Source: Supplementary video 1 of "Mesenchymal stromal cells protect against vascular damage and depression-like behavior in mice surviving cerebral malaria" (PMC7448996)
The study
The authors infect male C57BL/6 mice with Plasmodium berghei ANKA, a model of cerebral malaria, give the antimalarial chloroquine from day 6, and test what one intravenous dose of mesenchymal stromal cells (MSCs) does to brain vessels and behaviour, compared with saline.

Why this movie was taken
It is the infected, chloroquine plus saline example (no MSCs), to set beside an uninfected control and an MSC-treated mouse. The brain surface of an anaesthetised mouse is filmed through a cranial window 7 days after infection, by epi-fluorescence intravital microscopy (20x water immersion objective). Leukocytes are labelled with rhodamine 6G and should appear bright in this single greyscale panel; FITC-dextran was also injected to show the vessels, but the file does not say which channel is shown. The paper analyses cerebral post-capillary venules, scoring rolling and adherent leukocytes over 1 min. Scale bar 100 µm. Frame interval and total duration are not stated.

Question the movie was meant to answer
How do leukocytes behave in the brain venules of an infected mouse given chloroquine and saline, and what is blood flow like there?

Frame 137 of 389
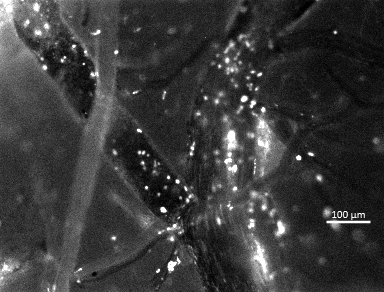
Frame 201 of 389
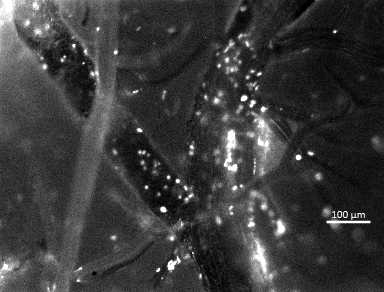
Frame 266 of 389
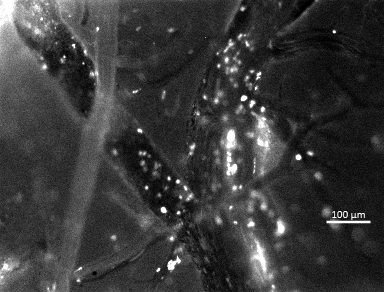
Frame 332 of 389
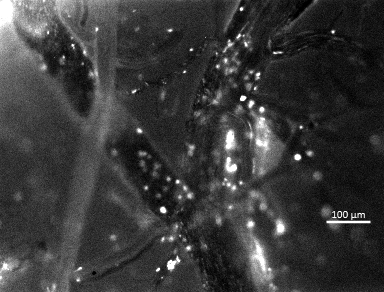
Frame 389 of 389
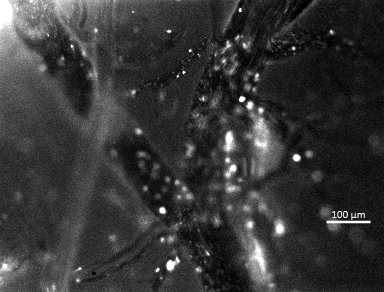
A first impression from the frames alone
Several vessels slow together late in the recording. Streaks turn into discrete grains in separate vessels: the notes measure the dotted tributary falling from more than 20 to about 1 µm per frame and the upper side vessel to about 9. Shared timing favours falling driving pressure, raised intracranial pressure, anaesthetic effect or a common outflow problem over local leukocyte capture. It also means shear, and therefore rolling and adhesion scores, depend on which minute is scored.

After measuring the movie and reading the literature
Brain venules slow unequally; one reverses flow
In one recording of one mouse with cerebral malaria, blood in a few small surface brain vessels slows gradually, one nearly stopping and one connecting vessel turning backwards, while the large trunk downstream does not share the late slowing and the brain surface itself shifts; the cause is not known.

What cannot be decided comes first. No blood pressure, heartbeat trace, intracranial pressure or frame time exists for this movie, and the two companion movies cannot serve as flow negatives, so no cause is proven. All of this is one mouse.

Blood does slow during the recording, but not uniformly or all at once. Against scrambled controls, the dotted tributary falls from about 15-22 to 0.5 px/frame and the upper side vessel from about 12-25 to 4, with decline under way before frame 300. Cells in the tributary visibly coast to near standstill. The upper trunk edge falls from about 5 to 2. The lower-left tributary slows moderately, and the right branch cannot be read. In the lower trunk, 3 of 3 lanes lose speed early and then show no comparable late collapse. The first reader's shared, late slowing is thus only partly right, and the different onsets count against one simultaneous cause.

One connecting vessel reverses. Its flow is one way in 10 of 10 windows before frame 270, seven above the null, weakens, wavers between about 286 and 313, then runs the other way. One leukocyte goes out and returns along the same path between frames 304 and 335. Reversal means that pressures at the two ends swapped, which points to the network rather than to independent leukocyte capture. It rests on one vessel and one tracked cell.

The tissue changes too. Its cells drift, generally more at the top, and focus tilts. Trembling offers a mixed clue. In 6 of 6 regions a fast sideways rhythm falls about four-fold while the slower vertical rhythm persists. I first read this as a fading heartbeat. Splitting it by rhythm and direction weakens that: the fast rhythm's small vertical part does not fall, and the slow rhythm's sideways part falls by the end. A change in how the tissue can move, for example by swelling or contact at the open craniotomy, is now slightly ahead at 40%, against 33% for falling driving pressure and 20% for blockage of the upward-draining limb, which contains the three clearest slowing sites.

The paper reports stasis caused by leukocytes in this video; its Fig. 3 shows the field and cell counts, with no course in time or reversal in the text read. The nearest opened paper proposes a venous outflow problem; others report lower shear across days and higher venular resistance. What remains new is slowing and one reversal seen within a recording. Changing flow could bias one-minute rolling and adhesion scores, but I did not test that.

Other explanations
1. Falling arterial driving pressure (heart, anaesthesia or illness), about 33%. For: several vessels slow; the 0.455 x motion, possibly heartbeat, falls about four-fold and before the other rhythm. Against: late lower trunk nearly steady; y part of that rhythm does not fall; heartbeat identity is inferred and may be aliased.
2. Local outflow obstruction of the upward-draining limb by leukocytes or clot, about 20%. For: the three clearest slowing sites all belong to that limb; the trunk is crowded and the upper-left vein almost stagnant. Against: lower-left tributary also slows moderately; lower trunk does not speed up; no visible shift of the split point.
3. Independent leukocyte capture in each vessel, about 5%. Against: reversal; smooth deceleration of whole columns of cells.
4. Focus, drift or frame-interval artefact alone, about 2%. Against: a tracked cell turns back; slowing unequal; steady 0.29 rhythm.
A pure common-cause, same-moment slowdown, as first proposed, is not supported: onsets and sizes differ.

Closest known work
Nearest: PMC4222339 (opened, passages), Frevert and Nacer: leukocytes impair venous outflow and raise intracranial pressure in this model. Same idea of a network outflow problem; no slowing within a recording or reversal in passages read.
PMC3688552 (opened, passages): venular wall shear stress falls from 1.95 to 1.33 Pa between day 0 and day 6, mainly by lower velocity. Same direction, over days.
PMC3118350 (opened, passages): adherent leukocytes raise venular resistance. No time course within a recording.
PMC3486917 (opened, passages): in a different malaria infection, one slow branch abruptly speeds up beside fast ones. Branch-specific, opposite sign.
PMC4256476 (opened by keyword): no relevant hit on reversal, flow direction or stasis.
PMC6206133, PMC3042979, PMC11969196: search openings only.
Left as new: frame-by-frame slowing in individual vessels, and one reversal, in this infection.

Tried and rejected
Right-branch slowing, claimed in my first draft, withdrawn after the stricter null. Heartbeat-loss as lead explanation lowered after splitting the motion by rhythm and axis. Early speeds in mid upper trunk, outflow vessel and the near-stagnant vein: search limit or static-cell locking, not used. First automatic track of the reversing cell failed, redone. Single-track tracing in the dotted tributary stuck on an adherent cell. Pale vessel width 19.5 to 18.5 px with fading and defocus: no constriction claim. Dark-lumen contrast of the reversing vessel fades after frame 340, unexplained. Control flow kymographs too sparse. Effect of slowing on rolling or adhesion counts was not tested.

